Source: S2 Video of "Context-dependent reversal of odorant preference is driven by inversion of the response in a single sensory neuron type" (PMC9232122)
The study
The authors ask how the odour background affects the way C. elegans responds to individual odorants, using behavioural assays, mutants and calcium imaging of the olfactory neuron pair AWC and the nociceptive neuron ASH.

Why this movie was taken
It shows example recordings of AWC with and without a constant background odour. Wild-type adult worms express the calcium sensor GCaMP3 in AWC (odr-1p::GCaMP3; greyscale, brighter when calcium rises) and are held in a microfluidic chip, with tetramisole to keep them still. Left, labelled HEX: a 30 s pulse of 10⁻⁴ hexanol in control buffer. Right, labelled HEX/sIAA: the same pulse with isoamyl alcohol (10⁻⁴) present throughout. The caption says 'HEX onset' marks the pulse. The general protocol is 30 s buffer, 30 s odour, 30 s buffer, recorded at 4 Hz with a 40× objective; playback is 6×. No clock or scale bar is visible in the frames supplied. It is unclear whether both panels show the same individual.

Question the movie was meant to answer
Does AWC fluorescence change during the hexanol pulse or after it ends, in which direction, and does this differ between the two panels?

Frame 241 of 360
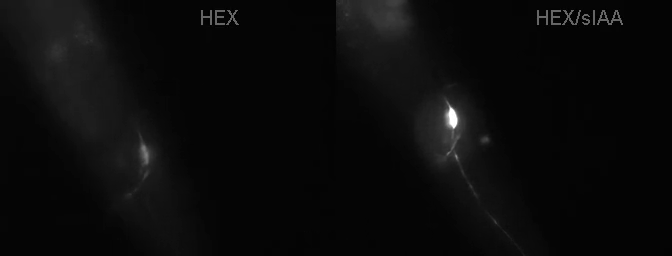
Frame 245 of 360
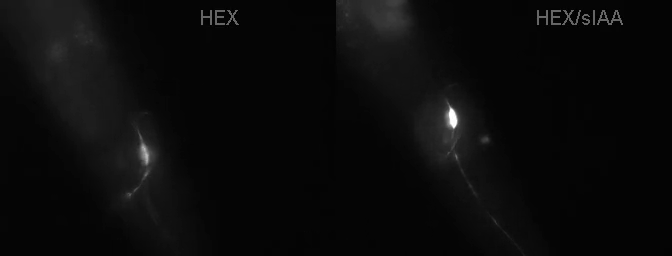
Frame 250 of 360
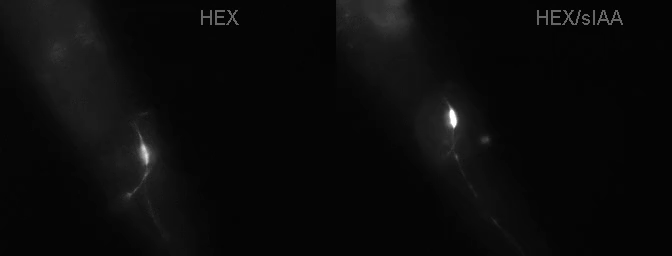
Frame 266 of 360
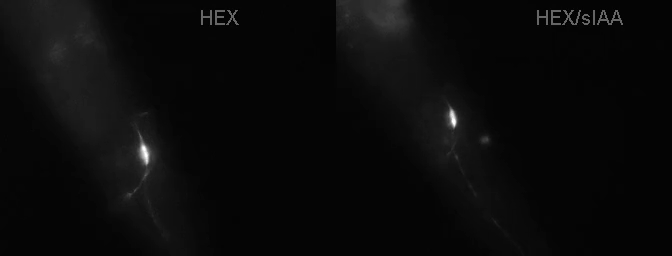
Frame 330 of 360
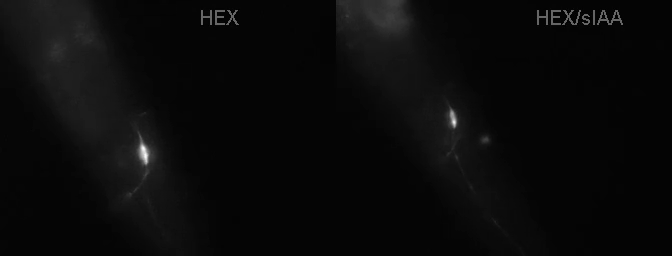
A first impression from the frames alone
The reversal extends to odour offset: rebound in HEX, fall without an off response in HEX/sIAA. Seen: HEX processes and then soma brighten on removal. HEX/sIAA processes and soma fall and plateau, with no secondary rise through the last supplied frame. If hexanol drove inhibition and stronger excitation together in the excited cell, removing both might expose a delayed rebound; none is visible. Inference: the inhibitory route may not be engaged under the background, rather than being outweighed. The remaining isoamyl alcohol could also suppress a rebound, since it is itself an attractive AWC odour.

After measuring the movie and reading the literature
Smell neuron's end-of-odour response also flips
In the one recording of each kind, a worm smell neuron brightens when hexanol alone is removed but dims below its starting level when another odour stays present; the paper already plots this, and it cannot tell us whether the neuron's inhibitory route was switched off or merely outweighed.

What cannot be settled comes first. Whether the background odour leaves hexanol's inhibitory route unused, or merely outweighs it, needs separate removal of the two odours, hexanol doses and single-neuron offset traces. None was available. What follows rests on one recording per condition.

AWC normally falls silent in attractive odour and fires up when the odour leaves. The HEX recording (1 of 1) shows this: after frame 241 the axon climbs from about 26 to 41 grey levels within 2 s, above its earlier 29-30, then relaxes; the soma recovers without measurable overshoot. In HEX/sIAA (1 of 1) the soma falls from 93 to 40 and stays there, 13% below its starting level, while a nearby bright spot and the body stay stable. The axon returns only to baseline, and the soma drifts, so part of the undershoot may be focus.

Absence of a rebound is informative only within limits. A rebound of 5 grey levels delayed by 5 s would have been seen in the axon. An immediate rebound up to 16 levels, covering the HEX range, would leave only a shoulder there. Larger ones, or 16 levels in the soma or 5 in the glow, would have shown. So strong co-active inhibition with simple addition is disfavoured; modest inhibition is not.

Mutants pull the other way. In the same background, odr-3 mutants are inhibited by hexanol and rebound strongly on removal. A 2025 preprint reports removal-evoked activation in AWC-OFF cells lacking GCY-12. Benzaldehyde also keeps a small off rise in wild type. Isoamyl alcohol therefore does not abolish rebounds. But mutations may re-route signalling, odr-3 cells may not be fully saturated, and odr-1 mutants keep the excitation and simple fall. I put latent or outweighed inhibition at 45%, not engaged at 35%.

Small signs against a strict absence of off responses exist: a spike at removal in the Fig 3D and 4C means, about one sIAA row in Fig 2A that brightens at offset, and a 1-level glow rise at frames 238-241. The figure panels share data, and the cell shifts by 0.7 px at that moment in the movie, so an artefact is as good.

The main finding is not new. Fig 2A plots the offset, and the preprint states it in words. S1 Video is behavioural; S2, S3 and S5 figures could not be viewed.

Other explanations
R1. Inhibitory route not engaged in wild type under sIAA (first reader). For: no delayed rebound, no large immediate one, authors' distinct-pathway model. Against: HEX-size immediate rebound is hidden in the axon; odr-3 and gcy-12 mutants retain inhibition plus rebound in sIAA. About 35%.

R2. Background isoamyl alcohol abolishes rebounds. Against: in sIAA, benzaldehyde offset still gives a smaller off rise (Fig 2D), odr-3 cells rebound strongly, and isoamyl alcohol removal gives a reduced off response (author reply). Damping is likely; complete abolition about 10%.

R3. A brief off transient exists in wild-type sIAA. For: spike at offset in the sIAA means of Figs 3D and 4C; the glow rise; in the Fig 2A sIAA heatmap about one row, at the bottom, brightens at offset without the usual on response. Against: 3D and 4C share wild-type data, Fig 2A mean hardly shows it, the soma moves at that moment, valve artefact possible. About 20% that it is biological.

R4. The below-baseline fall is drift or bleaching. For: the axon does not undershoot (1.03), the soma drifts, and the authors' bleach fit uses the last 20 s. Against: spot and body stable, published means also undershoot. About 20%.

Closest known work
- PMC9232122 (source, opened): same experiment, offset plotted in several figures; not interpreted there as a test of the inhibitory route in passages read.
- PMC12324235 (opened, passages; 2025 preprint, nearest): says in words that in sIAA addition and removal of hexanol 'instead activate and inhibit both AWC neurons'. Adds removal-evoked activation in gcy-12 AWC-OFF cells in sIAA. Its figures were not viewed.
- PMC8600271 (opened, passages): AWC outward current to odour, transient inward current on washing off; no background odour.
- PMC3426523 (abstract only): model of the AWC removal transient.
Left as new: nothing in the main observation. Only a possible brief off blip in sIAA, unproven.

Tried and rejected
- First tracking failed on empty frames; redone.
- My earlier claim that an immediate rebound of any tested size is invisible was too strong: extending the test to larger sizes, soma and glow shows that large ones would be seen. Mechanism probability lowered from 60% to 45%.
- General bleaching or gain as the whole cause of the fall: rejected by spot and body.
- Late axon creep as delayed rebound: rejected, same size as pre-pulse drift.
- HEX soma overshoot: not measurable (clipping).
- Glow rise at 238-241 as a proven off response: not accepted, soma shifts -0.69 px at the same time. Earlier plateau steps show only a weak correlation of glow with soma shift (-0.37 in x, -0.17 in y), so movement is not proven either.
- Glow identity (other AWC, neuropil or scattered light) not established.

